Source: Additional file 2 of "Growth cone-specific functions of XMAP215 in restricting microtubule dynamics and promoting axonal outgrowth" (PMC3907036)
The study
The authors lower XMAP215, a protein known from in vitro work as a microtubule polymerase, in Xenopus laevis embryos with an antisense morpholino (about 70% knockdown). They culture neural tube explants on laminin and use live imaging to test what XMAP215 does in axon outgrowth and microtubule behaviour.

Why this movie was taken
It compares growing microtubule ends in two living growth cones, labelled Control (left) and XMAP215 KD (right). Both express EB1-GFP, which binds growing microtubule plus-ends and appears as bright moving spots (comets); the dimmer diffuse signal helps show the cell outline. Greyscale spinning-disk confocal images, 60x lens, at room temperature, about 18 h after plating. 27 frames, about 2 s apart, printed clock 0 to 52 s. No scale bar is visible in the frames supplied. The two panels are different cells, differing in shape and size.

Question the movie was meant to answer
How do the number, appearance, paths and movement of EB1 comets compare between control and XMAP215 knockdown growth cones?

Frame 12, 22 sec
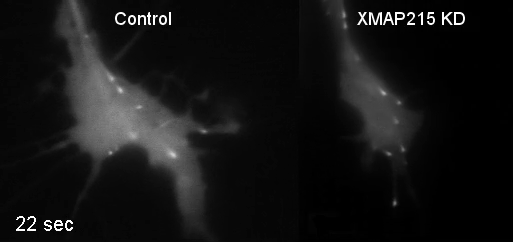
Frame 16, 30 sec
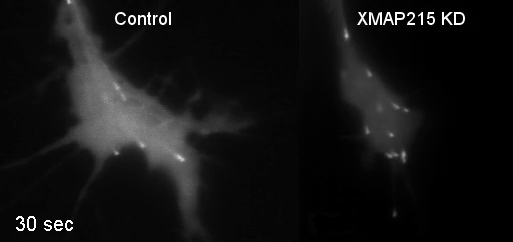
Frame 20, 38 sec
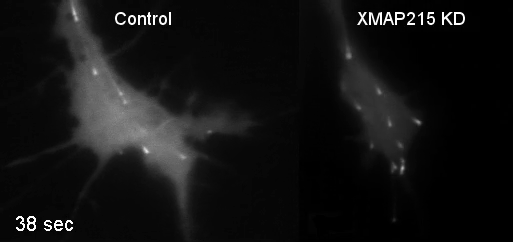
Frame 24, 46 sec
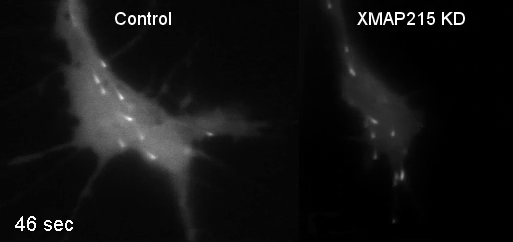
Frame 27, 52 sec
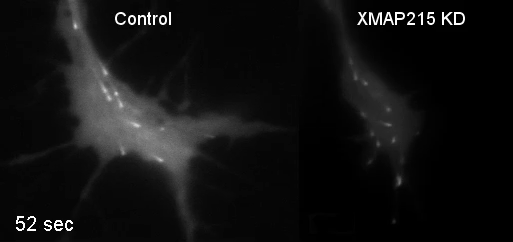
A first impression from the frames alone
Two EB1 episodes stop at nearly the same spot in the process, about 12 s apart. Frames: the first comet moves into the process base and fades at about 24-26 s. After a gap, a comet is clear from 38 s almost exactly where the first was lost. It brightens and holds that place until about 46 s, then edges forward as the process lengthens. The notes treat these as separate visits. Inference: this may be one microtubule that stayed, stopped growing and was rescued at the same site, or a local barrier that stalls successive ends. Either would mean the microtubule persisted, or a stall site persisted, while the veil spread without a visible growing end. Coincidence and focus loss remain possible.

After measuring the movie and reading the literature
Microtubule tip goes dark, another lights up nearby
Once in one control nerve growth tip, a growing microtubule end stopped and dimmed at the root of a side branch and about six seconds later a growing-end signal lit up less than half a micrometre away; this may be an ordinary pause and restart, but a chance neighbour fits almost as well and the movie cannot tell them apart.

First, what could not be tested: identity of the microtubule needs a tubulin label, which this movie lacks, and the one test of coincidence that could be run did not reject chance. Everything below is 1 event in 1 cell.

Growing microtubule ends carry EB1 and lose it within seconds when growth stops (established). The first reader saw two EB1 episodes at nearly one place in a side process of the control growth cone and asked whether one microtubule parked and restarted.

The core is there, with corrections. A comet runs into the process neck at about 1.5 px/s, near 10 um/min at the inferred scale, stops by 24 s and fades in place. It stays dimly visible to 30 s. A second spot is detectable at 36 s, 0.35-0.5 um further out, and brightens in place to 44 s. The dark interval is two frames, about 6 s between detections and half what was claimed; an in-focus spot a quarter as bright as either comet would have been found there. The final movement is mostly sideways, with the veil's lower margin.

Three measurements weaken the special reading. Stops of 8 s or more occur in 9 of 23 bright tracks in this cone. Fifteen of 23 tracks begin after the first frame, so first detection without an approach is usual. Near-site end-to-start pairs number 2 against 0.77 expected within 6 px, p=0.10. In addition, the first comet is broader than the second, and the neck broadened into a veil between them, with local edge sharpness falling. Different heights, or different microtubules, are therefore plausible.

I put a pause and restart of one end at about 40%, a different microtubule at 38%, temporary defocus of one end at 14%, and a local barrier at 7%. The barrier idea suffers because stops are widespread and the second spot was not seen to arrive. The slight lead of the pause rests on nearness, the short gap and the lack of a regrowth track, none of it decisive.

All five figures of the source paper were viewed. None shows or plots the event, and the text does not describe it. Its tracking closes gaps up to eight frames, and it reports inward lattice drift and shared tracks in controls, which supply much of an ordinary account. Pausing, rescue and EB decay are known. The other available movie has no EB1 label. What remains new is one unreported event of a known kind, with mechanism and identity untested.

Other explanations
1. A different microtubule, from out of focus or first detectable there by chance: about 38%. For: episode 2 is narrower (1.2-1.45 vs 1.75-2.45 px), so probably at another height; 15 of 23 tracks begin after frame 1; nearness not significant; control tracks share paths (Fig 4L). Against: must appear within 0.5 um and 6 s of the first. 

2. One end that left focus and kept growing or kept EB1: about 14%. For: episode 1 widens while fading; local veil-edge sharpness drops before the gap. Against: peak and integrated signal both fall over 22-26 s with little widening (81 to 35; 3268 to 1851); veil-edge sharpness had not recovered when the sharp second spot appeared; whole-cone sharpness steady. 

3. A fixed local barrier that stops successive ends: about 7%. For: another end stays near a neighbouring process base for 0-10 s, and Fig 2A shows a comet near a process root (placement inferred). Against: stops occur widely (9 of 23 tracks), episode 2 was not seen to arrive and then stop, the cell shape changed. 

4. Noise, compression or splice: about 1%. Both spots are far above texture and frame differences are smooth without duplicates.

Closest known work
Nearest opened: PMC3907036 (source): same cell and probe, inward lattice translocation, co-linear tracks, gap-closing tracking. What remains new is only this one unreported, unresolved event.

PMC6225807 (opened at passages): growth cone model with Aplysia catastrophe and rescue rates and rearward translocation. Same: stop and rescue are ordinary. Differs: model, no EB1 event at a process neck.

PMC6035287 (opened at passages): CLASP; growth, shortening and pause; in vitro pauses to about 60 s with weak EB at the tip; barriers. Same: pausing with reduced EB and resumed growth. Differs: not growth cones.

PMC5383399 (opened at passages): KIF21B pausing factor. Same: ends that stop but persist. Differs: no link to this cone.

PMC8606533 (opened at passages): pauses as a standard part of in-cell dynamics; models EB decay. Differs: other cultured cells.

PMC4485311 (review, opened at passages): pioneer microtubules coupled to filopodial actin. Differs: no single-site restart.

Other hits seen only as titles/openings.

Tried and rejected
Splice, duplicate and bleaching check: smooth. Focus: whole cone steady, local veil-edge sharpness fell, so local defocus is not fully excluded. Injected spots: gap is real for in-focus ends above about a quarter of the comet peaks. Approach track: only noise-level candidates, and absence proved common for other tracks. Hotspot test: no significant excess; the first version included static edges, KD lettering and merged tracks and missed the claimed pair by its 5 px limit, so it was redone on bright control tracks with radii 4-8 px; 15 ends and 15 starts give little power. Stall specificity: rejected, 9 of 23 tracks stall. KD kymographs: arrivals and endings at or near cell tips, not the same behaviour. Texture flow first hit its search limit, redone frame by frame. My first draft put the pause at 50% and relied on the missing approach track; the counts in a check lowered it.

